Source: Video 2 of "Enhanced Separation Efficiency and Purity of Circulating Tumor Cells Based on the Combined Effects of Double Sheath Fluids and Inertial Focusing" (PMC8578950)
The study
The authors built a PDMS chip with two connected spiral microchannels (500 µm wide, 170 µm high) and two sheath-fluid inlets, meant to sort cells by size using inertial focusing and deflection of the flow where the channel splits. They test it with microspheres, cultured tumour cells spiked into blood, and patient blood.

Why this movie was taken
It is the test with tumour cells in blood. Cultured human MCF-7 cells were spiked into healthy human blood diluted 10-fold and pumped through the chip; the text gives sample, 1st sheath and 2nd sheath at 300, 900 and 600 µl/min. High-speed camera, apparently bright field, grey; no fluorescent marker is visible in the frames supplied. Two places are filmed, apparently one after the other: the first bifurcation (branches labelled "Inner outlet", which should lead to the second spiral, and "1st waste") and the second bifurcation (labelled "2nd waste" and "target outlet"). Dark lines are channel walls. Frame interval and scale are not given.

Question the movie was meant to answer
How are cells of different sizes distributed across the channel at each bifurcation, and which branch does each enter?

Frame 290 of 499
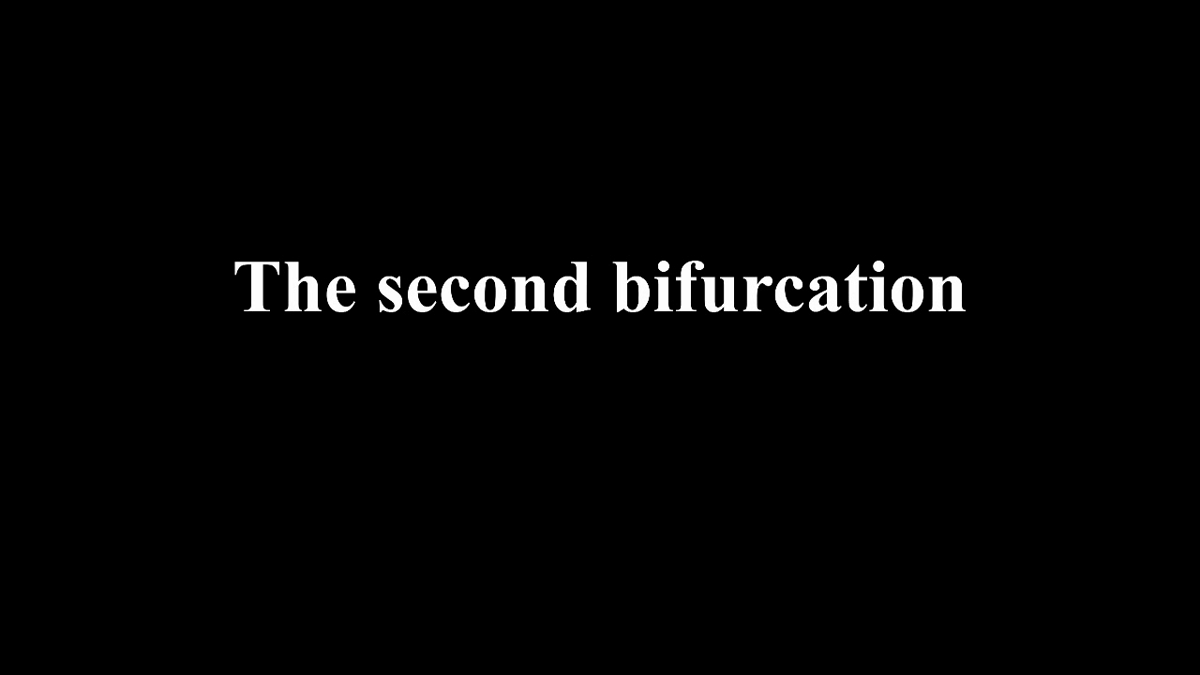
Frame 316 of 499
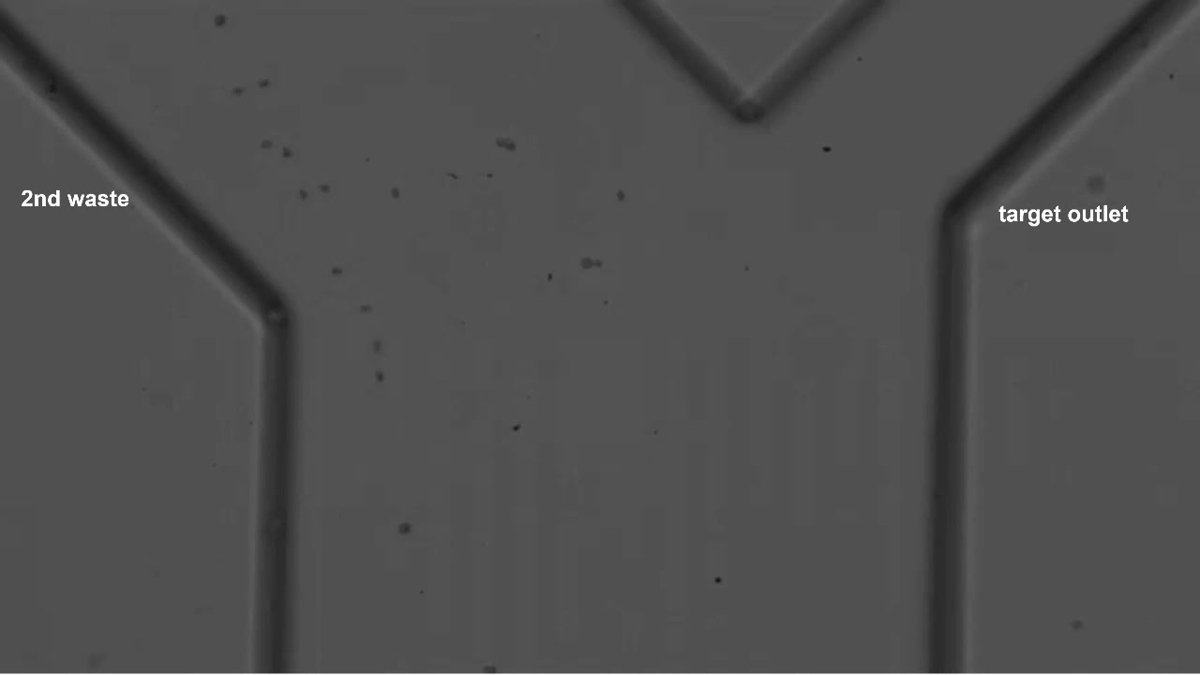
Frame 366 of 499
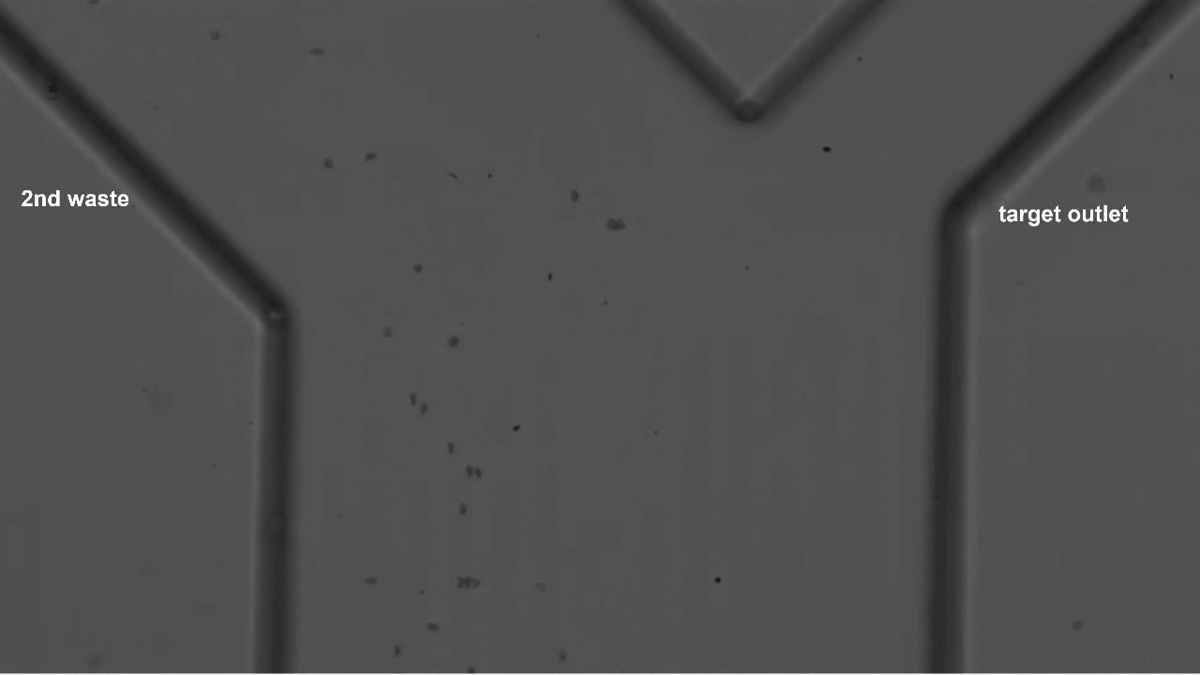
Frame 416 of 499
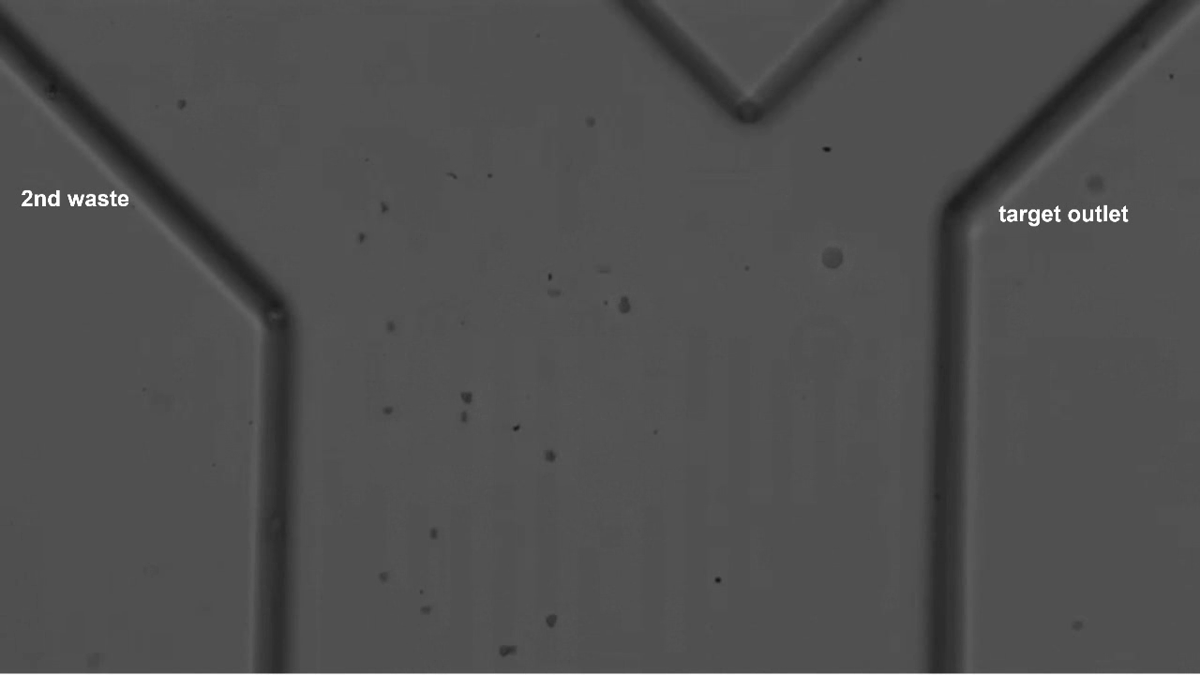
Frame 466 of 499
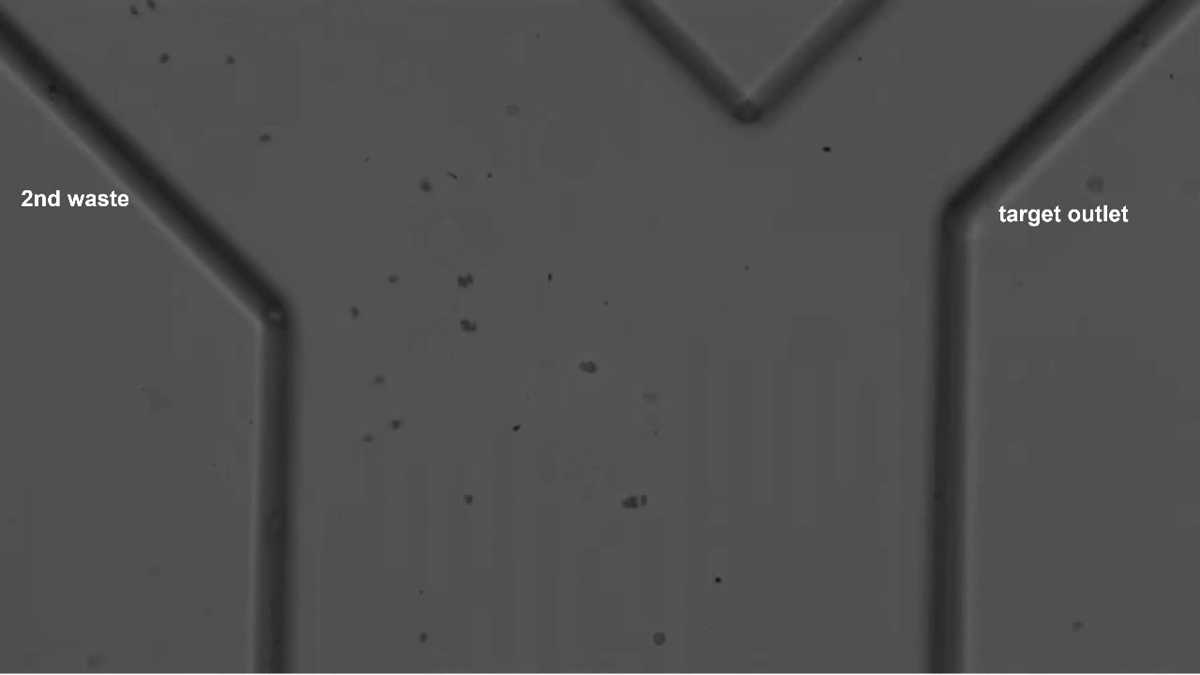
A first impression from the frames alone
Rows of blood cells travel broadside to the flow, perhaps rolling like logs, which could make them focus like single cells. Seen: the four-cell row lies roughly across the flow in frames 374, 386 and 397, over more than half a channel width of travel. The three-cell row at frames 363-366 is also transverse, and its cells look like short parallel bars, as edge-on discs would. Established: the strongest shear in a wide, shallow channel is usually across its depth, so its vorticity axis points across the width. Inference: a short red-cell stack rolling about that axis would stay transverse, and its rotating diameter would be close to one red-cell diameter. That would explain the puzzle in Note 8, where a row longer than the MCF-7 candidate still leaves with the blood cells. Loose neighbours carried in a flat velocity profile are the main alternative.

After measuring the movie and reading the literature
One four-cell blood row crosses view sideways
One row of four blood cells stayed side by side across the stream while crossing the view, but most other small groups turned or tilted, no rolling could be seen, and groups lay nearer mid-channel than single cells rather than sharing their position.

What went against the idea comes first. Of 13 candidate groups tracked at the second bifurcation, only one, the four-cell row, stayed within 10 degrees of transverse across the view. The three-cell row began transverse but tilted to 27 degrees. In patient blood, none of seven groups stayed within 10 degrees even upstream of the split. Wide groups outnumber tall ones nine to two, but this does not reach significance (p=0.065), and falls to six against two when three possible leukocytes are left out. A general habit of travelling broadside is therefore not shown.

The one stable row is nevertheless real. It is visible in raw crops, keeps its shape for 27 time steps and travels about 440 pixels. As the stream turns into the waste branch, the row does not turn with it: its angle to its own path falls from 89 to 61 degrees. Close neighbours generally move together: 11 pairs less than 16 pixels apart have far lower relative speeds than wider pairs, though four pairs at 16-24 pixels separate quickly. Whether cells adhere is untested.

Rolling was not seen. A symmetric stack rolling about its axis looks unchanged from above, so the four-cell row cannot distinguish rolling from simple transport. Three other groups change offset in a manner that suggests out-of-plane turning, but most fits are inconclusive. Sixteen single cells stay elongated across the flow, which simple log-rolling of discs does not explain.

The proposed consequence is also weakened. Groups lie nearer mid-channel than single cells (p=0.002 for 13; p=0.016 for ten without compact objects), with eight of ten inward of same-time singles (p=0.11). Patient blood shows the same direction in six of seven. Position does not depend on row length among 13 groups. Thus groups do not clearly share the position of single cells, although they still head for the second waste.

The source passages and figures examined do not address this; supplementary images could not be opened. A tumour-cell string triplet lying across the flow and log-rolling, with string triplets migrating at single-cell speed, is already published in PMC10145537, and the review PMC8000912 gives the general rules. What remains new is one blood-cell row in a wide spiral, with cause unknown. Side-view imaging or a marked cell would be needed to go further.

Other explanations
Log-rolling of the four-cell row: 0.25 for that one row; not generalised. For: n=1 holds transverse without foreshortening; estimated depth shear (inference from speed 17.7 v ~21 px/step) would turn it about 100 deg in view. In groups 43, 361 and 363 offset changes resemble out-of-plane turning (3 of 11 fitted). Against: no texture turns in the row; a sinusoid did not beat a line for it (0.25 v 0.25); 61 of 66 singles keep their aspect class, 16 of them persistently across the flow, which log-rolling discs do not explain.
Loose neighbours: 0.3 as a part or whole of the best explanation. For: 105 separates, row widens 30 to 34 px, spacing ~6 um is wide for a rouleau. Against: low relative speeds; observed tilts (+6, +27, +24) are opposite to passive-line predictions (-13, -54, -41). Caveat: that prediction mixes depth with width, and close pairs that last are selected for equal speed.
End-over-end tumbling: unlikely for the four-row in this view; possible for 338 and Video 3 group 501.
Leukocytes among compact objects: real possibility; they would also lie inward. The source's Fig 1 draws leukocytes and red cells together on the outer-wall side.
Artefact: unlikely for the row itself, visible in raw crops.

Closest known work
PMC10145537 (opened, 33, 38): a string triplet of cultured tumour cells orthogonal to flow, rotating about the width axis, called log-rolling; string triplets migrate at a speed comparable to single cells. Same idea, better resolved. Differs: A549 cells, straight 160 x 50 um channel, attributed to blockage >0.72, migration speed rather than final position.
PMC8000912 (opened, 31, 36): oblate particles log-roll, prolate usually tumble; rotational diameter sets position. 
PMC13118628 (opened, 34): same group, blood-stream broadening under load; no row orientation in passages read.
PMC5446400 (not opened): sorting CTC clusters by size and asymmetry.
Left as new: one transverse four-cell blood row in a wide spiral, without a demonstrated mechanism.

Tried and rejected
My first reading, that groups are mainly transverse, was dropped after the per-group tilt census (40) and sign tests (44). Pair-angle data (13) rejected for orientation because streamwise neighbours can merge. Sinusoid fits (27) inconclusive. Checks ended in script errors after printing the values cited; the same-time control was completed from 41 and 44. Tests that cannot be run: side view or marker for rotation, chemical test of adhesion, cell identity, tracking upstream of the view.

